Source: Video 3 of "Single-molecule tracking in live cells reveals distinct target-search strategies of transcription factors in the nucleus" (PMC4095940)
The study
The authors film single proteins in the nucleus of live U2OS (human osteosarcoma) cells and analyse their paths, to ask how transcription regulators move through the nucleus in search of their targets. They compare c-Myc, P-TEFb, histone H2B and the free fluorescent tag.

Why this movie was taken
It is an example of the raw data and tracking for one c-Myc molecule. c-Myc is fused to Dendra2, a photoconvertible protein; sparse 405 nm pulses convert few molecules at a time, which are then seen under continuous 561 nm light. Left: raw camera image (grey, brighter means more signal, noisy background) of a small region of the nucleoplasm. Right: the path reconstructed by the localization and tracking software, as a line. A single focal plane is imaged (focal depth about 0.6 µm), so a molecule can move out of focus. Exposure 10 ms, one frame every 10.5 ms, 142 frames, about 1.5 s; clock in ms printed. Scale bar 1 µm.

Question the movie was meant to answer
How does a single c-Myc molecule move in the nucleoplasm over time, and over what distance?

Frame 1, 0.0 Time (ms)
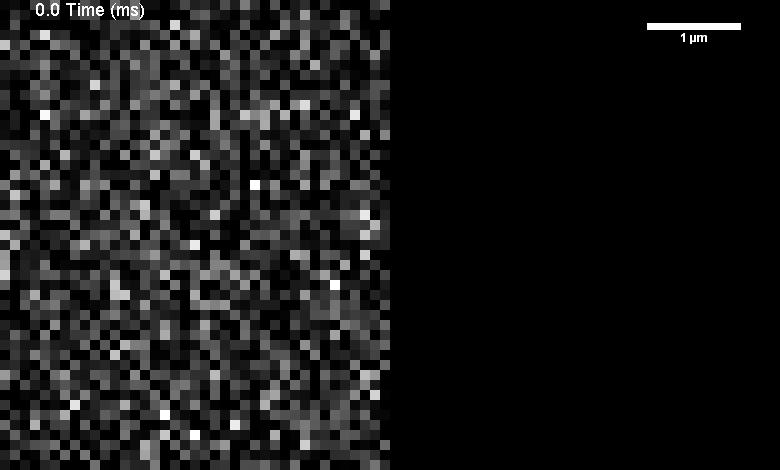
C-Myc is a transcription factor that pairs with Max through its helix-loop-helix and leucine-zipper region and binds E-box DNA, where it helps recruit cofactors, including P-TEFb, that promote transcription. To reach such sites it must travel through nucleoplasm crowded with chromatin, and in other work transcription factors alternate between diffusion and brief binding. This movie asks how one c-Myc molecule divides its time between these behaviours and how far it gets. A freely diffusing protein of several µm²/s would move a few tenths of a micrometre per 10.5 ms frame and soon leave the 0.6 µm focal slice, whereas a chromatin-bound one would stay nearly still. A pause alone, though, would not reveal what the molecule was bound to.

At 0 ms, no converted c-Myc-Dendra2 molecule can be identified in this few-micrometre patch of nucleus. The bright pixels are scattered singly or in small irregular groups, unlike the compact spot, a few pixels wide, expected from one fluorophore, and the software has drawn no path. The nucleoplasm is not empty of c-Myc: unconverted copies are invisible at 561 nm, and a converted one could lie out of focus or be blurred into the noise by fast movement.

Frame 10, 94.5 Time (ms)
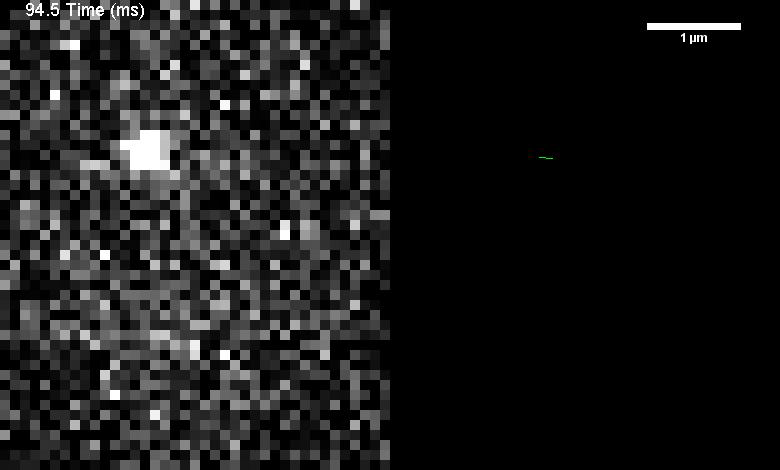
One converted c-Myc-Dendra2 molecule has become visible in this patch of nucleoplasm. No recognisable molecule shows through 84 ms. At 94.5 ms a compact spot roughly 0.4 µm across stands far above the noise, as expected for a single in-focus fluorophore. Dendra2 may just have been converted or left a dark state, or c-Myc may have diffused into the focal slice; one appearance cannot separate these. The light is concentrated rather than smeared, so c-Myc probably moved little more than the spot's own width during the 10 ms exposure.

The software draws its first step, about 0.15 µm. Its starting point was already marked at 84 ms, before the camera showed a spot, so the path appears to run about a frame ahead. A step this size suggests movement, but one step, with localization error, cannot distinguish slow diffusion from a short excursion or transient binding.

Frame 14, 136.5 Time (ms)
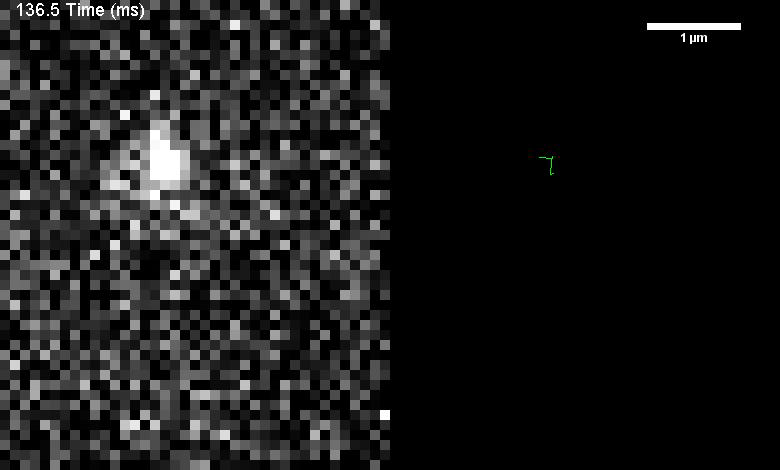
C-Myc is staying local: over about 42 ms its spot shifts only about 0.2 µm, where free diffusion at several µm²/s would typically carry it nearly 1 µm. The small displacements are uneven. The molecule shifts by about a pixel (0.1 µm) between 94.5 and 105 ms, holds almost still to 126 ms, then shifts again by 136.5 ms at roughly a right angle to the first move. Its image is now elongated with a faint skirt, perhaps because it moved during the exposure, though noise could do the same.

Small steps with an intervening pause could come from a weak or transient chromatin contact, a bound molecule riding on moving chromatin, or slow diffusion hindered by crowding. Two or three frames of stillness, close to localization error, cannot separate these, nor show that an E-box is involved. The drawn steps precede the matching spot shifts by one frame, supporting the earlier offset. Continuous brightness indicates that c-Myc has stayed within the focal slice.

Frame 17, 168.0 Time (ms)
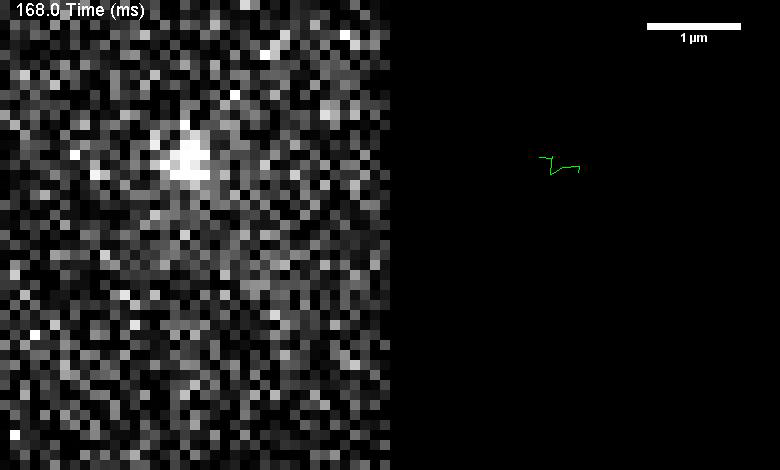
C-Myc is now drifting away from where it paused, which weakens stable chromatin binding as the explanation for its earlier small steps. Between 136.5 and 168 ms its spot shifts about 0.3 µm, mostly sideways and mainly after 147 ms. In other work, chromatin-bound proteins such as H2B move far less than this in 30 ms. The pause near 105 to 126 ms may have been a brief contact with chromatin, or just a run of small diffusive steps.

The new steps, about 0.06 to 0.18 µm, correspond to very roughly 0.5 µm²/s, slower than several µm²/s for free diffusion. Crowding, repeated weak contacts or bulky partners could all slow c-Myc this way. Two successive steps in one direction are expected by chance and do not imply transport.

The molecule is still only about 0.5 µm from its start. Its spot looks somewhat weaker at 168 ms, from slight defocus or photon noise.

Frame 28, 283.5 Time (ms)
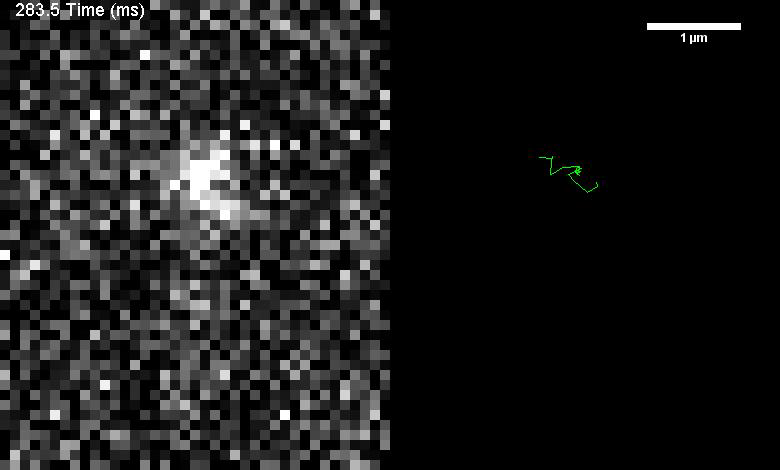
C-Myc has made a second, longer pause and then left it, which fits slow movement interrupted by brief trapping better than steady drift. From 168 to about 241.5 ms its spot stays within roughly 0.1 µm, close to localization error, and the path folds into a tight knot. At the roughly 0.5 µm²/s estimated earlier, it would typically have moved nearly 0.4 µm, so its mobility probably dropped here. A transient chromatin contact is a good candidate, but a slow partner or confinement in a crowded pocket could also hold it, and the target cannot be identified.

By 262.5 ms the spot has begun to shift, and the path includes a move of about 0.27 µm, so whatever held c-Myc let go within about 0.1 s. The spot at 283.5 ms is spread diagonally, probably by movement during exposure. c-Myc remains in focus, only about 0.7 µm from its start, so it is still searching locally.

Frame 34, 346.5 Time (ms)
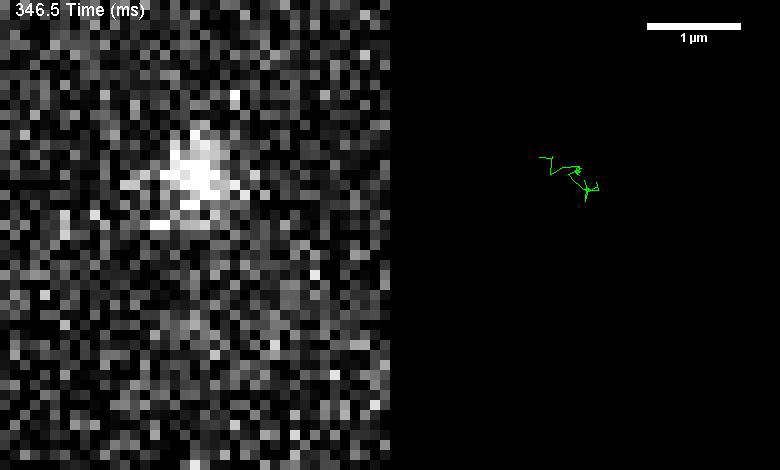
C-Myc has stopped gaining ground and is repeatedly crossing one small patch of nucleoplasm. Over 63 ms its successive steps, roughly 0.1 µm each, turn back on one another, so the path makes a small star about 0.25 µm across rather than extending outward. Net displacement of the spot is under 0.1 µm, where the earlier 0.5 µm²/s would typically give about 0.35 µm.

This differs from the tight knot of the second pause: the excursions are wider, so c-Myc is probably still mobile but hindered, perhaps in a pocket between chromatin or through brief, weak contacts. Revisiting the same spots would let a factor sample nearby sites more than once. Six steps can also reverse by chance, and localization error inflates apparent back-and-forth, so confinement is not proven.

The spot is brightest near 315 ms and broader and more ragged by 346.5 ms, so c-Myc stays in or near focus, roughly 0.6 µm from its start.

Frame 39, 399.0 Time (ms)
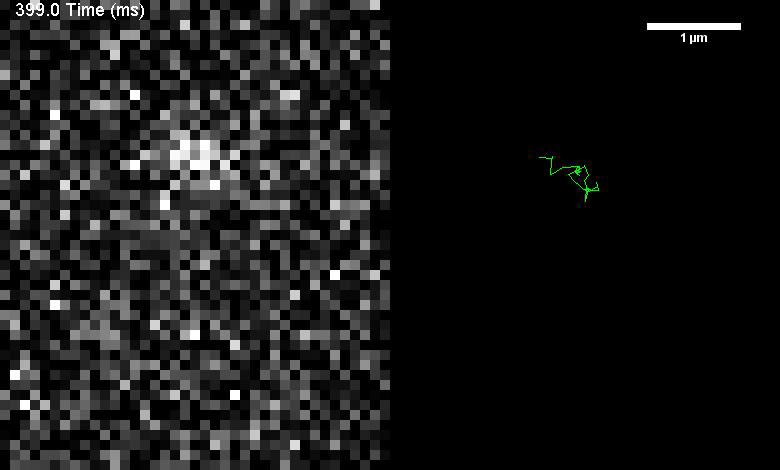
C-Myc has left the patch it was criss-crossing and moved back toward the site of its second, longer pause, so whatever hindered it there was not a lasting trap. Over 52.5 ms its spot shifts about 0.25 µm, and the path runs back in steps of roughly 0.1 µm, then bends to end beside the earlier tight knot. c-Myc is now only about 0.45 µm from its start, closer than it was 50 ms ago.

These steps imply very roughly 0.3 µm²/s, still slow for free diffusion. Such a return re-exposes c-Myc to nearby chromatin, and local obstacles could favour it. But a random walk over so short a distance often doubles back by chance, and the projection hides depth, so this need not be the same site. Nothing yet shows renewed binding.

The spot is clearly dimmer and more ragged at 399 ms. c-Myc may be moving toward the edge of the focal slice, although photon noise or a Dendra2 blink could also dim it.

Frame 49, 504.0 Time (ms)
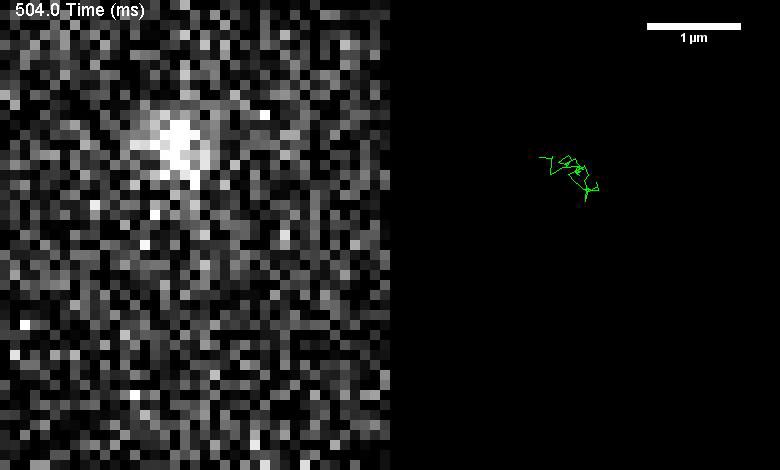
C-Myc is again held to a small patch of nucleoplasm, now between its starting point and the site of its second pause. After shifting about 0.1 to 0.2 µm toward its start by 451.5 ms, its spot stays within roughly 0.1 µm to 504 ms, where the 0.3 to 0.5 µm²/s seen earlier would typically carry it about 0.3 µm. The path loops over about 0.2 µm, looser than the second pause's knot, so brief chromatin contacts or hindered movement in a pocket are likelier than one firm attachment, though localization error and chance reversals also contribute.

The spot is bright again from 420 ms and compact by 451.5 to 483 ms, so the dimming at 399 ms was not a lasting departure from focus. About 0.4 s in a 0.6 µm slice suggests that c-Myc is slow in depth too. It is only about 0.3 µm from its start, re-exploring nearby territory rather than progressing outward.

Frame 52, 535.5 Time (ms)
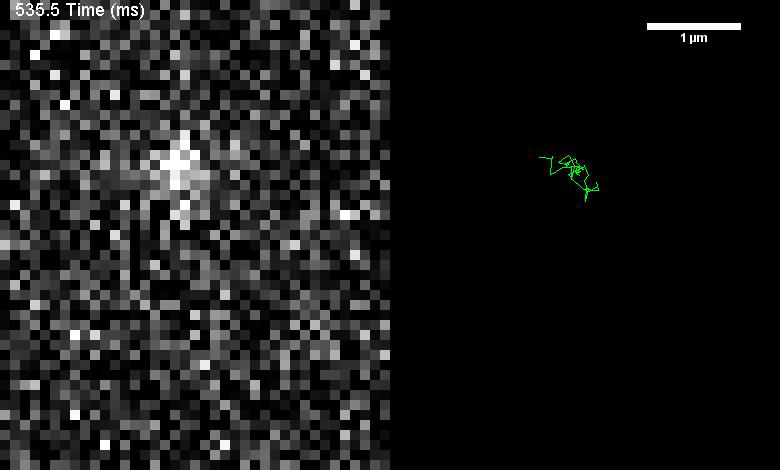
C-Myc has slipped out of the small patch it was looping through and is again close to the site of its second pause, so this third period of low mobility was also temporary. Its spot barely moves through 514.5 ms, then shifts about 0.2 µm in two successive steps by 535.5 ms. The newest path segments crowd in beside the earlier tight knot, still only about 0.4 µm from the start.

The move implies roughly 0.3 µm²/s, in line with earlier mobile stretches, so c-Myc appears to combine slow diffusion with short holds rather than to jump freely between sites. Repeatedly recrossing the same ground would favour re-encounters with the same chromatin, and a pocket bounded by chromatin could produce it, but so could a slow random walk seen for only 0.45 s.

The spot is dimmer and more ragged at 535.5 ms. Because a similar dip at 399 ms recovered, this need not mean that c-Myc is leaving focus.

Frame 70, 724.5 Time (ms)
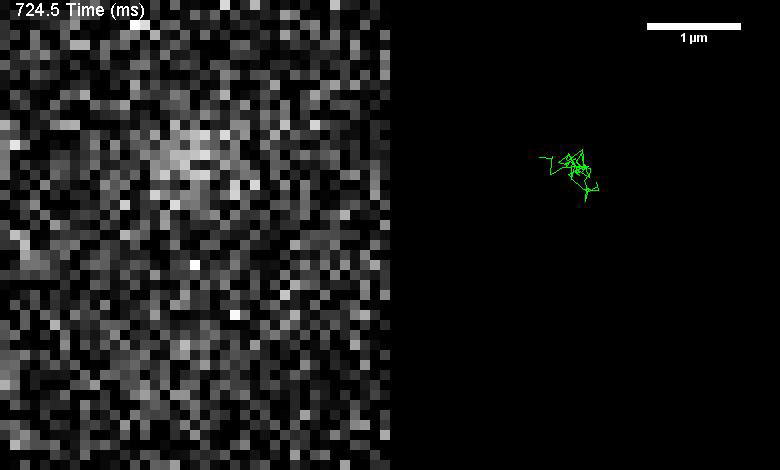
C-Myc has come back to the site of its second pause and been held there again. From about 661 to 724.5 ms the centre of its spot stays within roughly 0.1 µm, as tightly as in the earlier knot and less than 0.1 µm from it, where 0.3 µm²/s would typically carry it nearly 0.3 µm. An H2B molecule filmed the same way shifts about this little, so a transient chromatin contact is a good candidate for both holds. A slow partner or a crowded pocket could also act here, and the projection cannot show that the site is the same in depth.

Before this, c-Myc moved about 0.15 to 0.2 µm by 567 ms, then wandered back, and it now lies about 0.5 µm from its start.

Its spot is compact at 567 and 598.5 ms, so the dip at 535.5 ms was temporary. From 630 ms it is fainter and usually broader, unevenly, and by 724.5 ms it is a patch nearly 1 µm wide. Movement in depth fits best, since a Dendra2 blink would dim the spot without widening it. As the spot weakens, localization error grows, so much of the wide zigzag now drawn is probably noise.

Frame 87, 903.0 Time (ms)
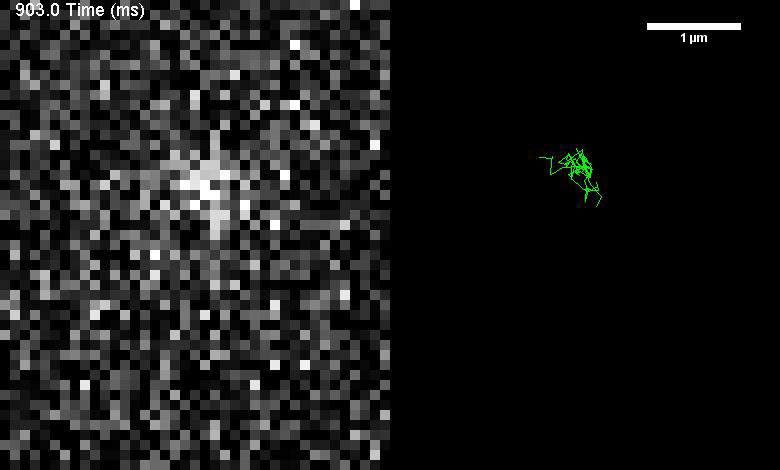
C-Myc has ended another long stay near its second pause site and moved back out to the patch it criss-crossed around 346 ms. From 724.5 to 871.5 ms its ragged spot wanders over about 0.2 µm and ends within 0.1 µm of where it began, where 0.3 µm²/s would typically carry it about 0.4 µm. By 903 ms it has shifted roughly 0.4 µm, to about 0.7 µm from the start, only slightly farther than it reached near 300 ms. The drawn path, still a frame ahead, already extends to about 0.8 µm.

That shift implies very roughly 1 µm²/s, but it need not mean a freer state. A steady random walk near 0.2 µm²/s, with realistic localization error, often produces one three-frame shift this large in a record of this length. Repeated low mobility near one site suggests a local pocket or clustered weak chromatin contacts more strongly than the shift shows release from them, though the fluctuating focus blurs positions.

The spot is compact and bright at 819 ms, so the apparent move toward the focal edge at 724.5 ms was not an exit. c-Myc probably wanders in depth too, within or near the focal slice.

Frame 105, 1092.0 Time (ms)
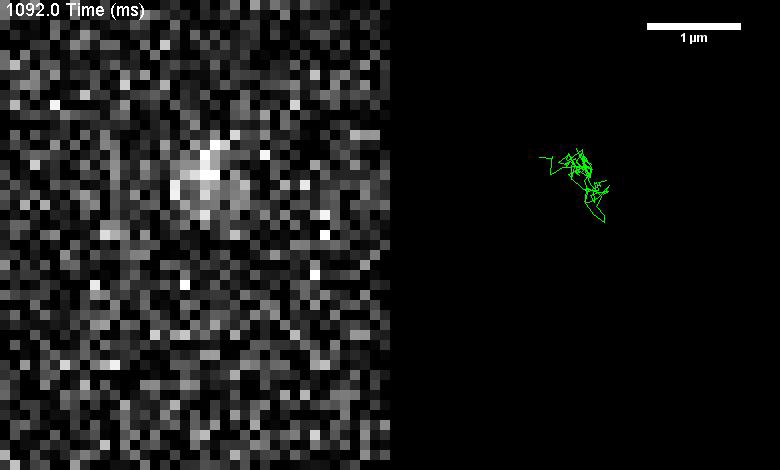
C-Myc did not turn its outward move into an escape: it reached nearly 1 µm from its start at about 934.5 ms, then doubled back and lingered in and beside the patch it had criss-crossed around 346 ms. Its spot moves roughly 0.25 to 0.35 µm outward in 31.5 ms and about 0.25 µm back in the next, so the outward run was brief, as expected within a slow random walk. From 997.5 to 1092 ms c-Myc wanders over about 0.2 µm and ends within roughly 0.1 µm of where it began, where 0.3 µm²/s would typically give about 0.35 µm.

New segments partly overlie the old star, so c-Myc has now lingered at two sites and revisited both. Neighbouring pockets between chromatin or clustered weak contacts could favour this. But a slow random walk in projection also crosses its old ground this often, and this stay is looser than the tight holds near the second pause site, so it does not require binding. The spot stays visible but ragged, so c-Myc remains within or near focus and some small zigzags may be localization error.

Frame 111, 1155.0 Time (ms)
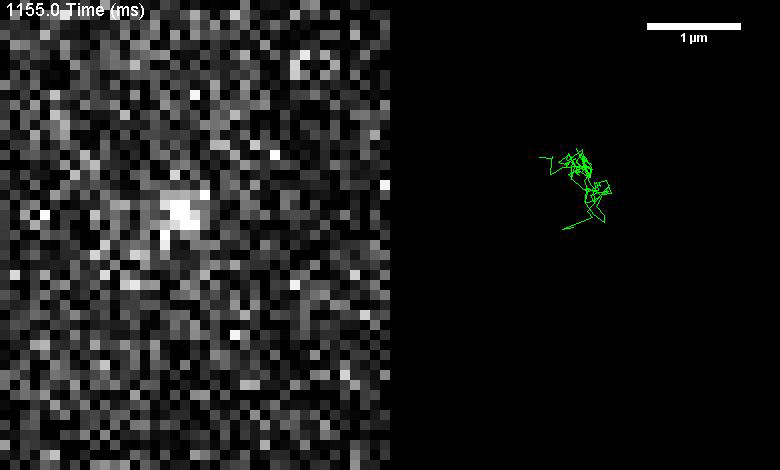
C-Myc has left the patch where it lingered and entered nucleoplasm it had not visited before, so this second site was not a lasting trap either. Its diffuse spot stays within about 0.1 µm through 1123.5 ms, extending the stay that began near 997.5 ms to roughly 125 ms. It then shifts about 0.4 µm by 1155 ms, a little over half of it by 1134 ms, and the path crosses in long steps to about 0.8 µm from the start.

This shift implies roughly 1.5 µm²/s, but picking out a fast stretch exaggerates the rate: a random walk near 0.2 µm²/s contains a shift this large in a substantial minority of records this long. Release from weak chromatin contacts or escape from a pocket remains possible, but the shift alone is weak evidence for a freer state.

At 1144.5 and 1155 ms the spot is bright and compact, so c-Myc is probably back near mid-focus. Its last shift is only about 0.1 µm, too little to show a new hold. The longest drawn step here, about 0.35 µm, is well above that shift, so localization error probably exaggerates it.

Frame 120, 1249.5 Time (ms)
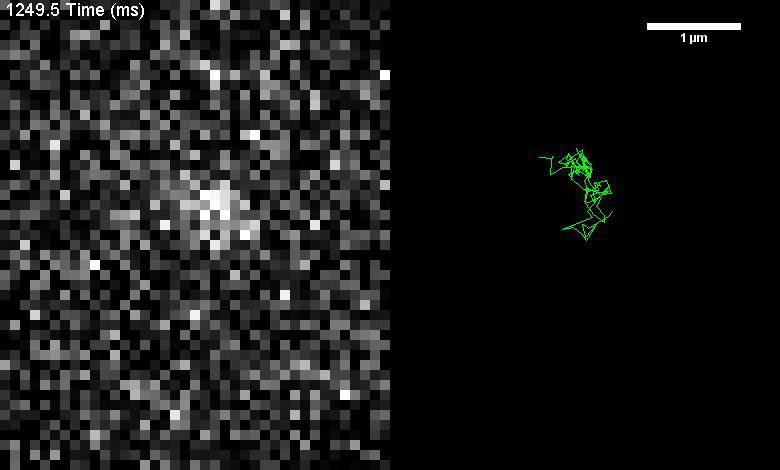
C-Myc lingered only loosely in the nucleoplasm it had just entered, then moved back toward the point where its excursion near 934.5 ms turned around, about 1 µm from its start. From 1155 to 1239 ms its spot shifts back and forth by roughly 0.2 to 0.3 µm with little net gain, and the path draws a small triangle. At 0.3 µm²/s it would typically travel about 0.3 µm, so these reversals fit slow diffusion and do not require chromatin binding.

The spot then shifts about 0.2 µm by 1249.5 ms. One such step, with a broad, uneven spot, is weak evidence for another fast hop. Returning near old ground again fits compact, repetitive exploration that would let c-Myc re-encounter the same chromatin, though chance doubling back remains possible.

The spot fades at 1197 ms but is bright again by 1218 ms, so a brief defocus, Dendra2 flicker or photon noise is likelier than departure.

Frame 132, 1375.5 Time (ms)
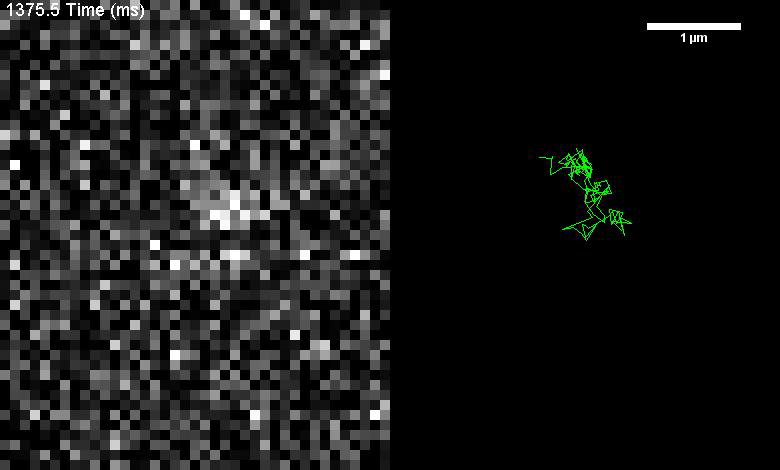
C-Myc is lingering again, this time in a third small patch of nucleoplasm just beyond the point where its excursion near 934.5 ms turned around. Over 126 ms its spot wanders by about 0.1 to 0.2 µm at a time and ends about 0.15 to 0.25 µm from where it began, where 0.3 µm²/s would typically carry it nearly 0.4 µm. The new path folds into a loose star about 0.3 µm across, briefly reaching about 1.2 µm from the start, its farthest so far.

The sharpest excursion, about 0.2 µm between 1312.5 and 1333.5 ms, is largely undone by 1375.5 ms. Such wide reversals argue against firm chromatin attachment and fit hindered movement in a pocket or repeated weak contacts, as at the earlier loose patches. A slow random walk could also do this, particularly as the spot is faint and spread from 1312.5 to 1354.5 ms, making localization poorer. By 1375.5 ms it is compact again, so c-Myc has probably stayed in or near focus.

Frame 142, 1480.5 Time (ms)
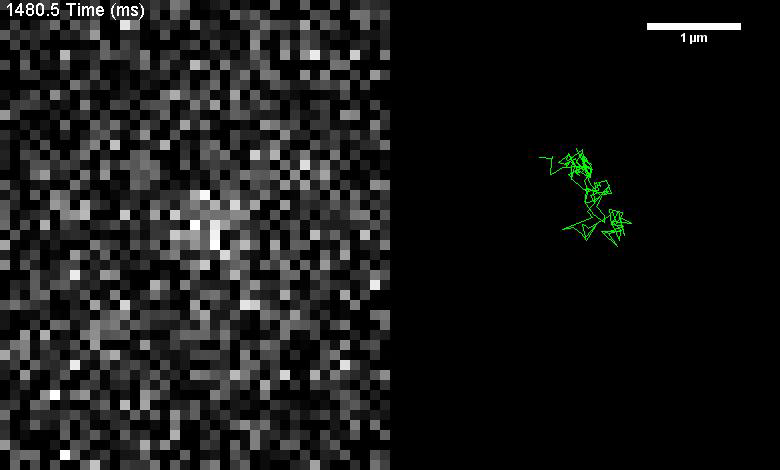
C-Myc is still wandering in and around the third patch. Its spot appears to jump roughly 0.2 µm by 1396.5 ms, shifts back and forth, and ends about 0.3 µm from its 1375.5 ms position. That is about what 0.3 µm²/s predicts, so this interval does not require binding or trapping. The path reaches about 1.25 µm from the start, then folds back over the star. The spot nearly vanishes into the noise at 1417.5 ms and is compact again by 1438.5 ms, so c-Myc probably strayed from focus briefly; positions drawn through the fade are poorly known.

At the end of the movie c-Myc lies only about 1.1 µm from its start after nearly 1.4 s, where several µm²/s would typically carry it 4 µm or more. Its long stay within or near focus supports slow or hindered movement in depth too, probably from crowding and brief chromatin contacts.

A steady walk near 0.2 µm²/s matches the net distance, and projection creates apparent revisits, so neither shows compact exploration. The two tight holds and the turning back over 50 to 200 ms are harder to get from such a walk, but they come from one track. A thin focal slice also favours long tracks from slow molecules, so this one may not represent most c-Myc.

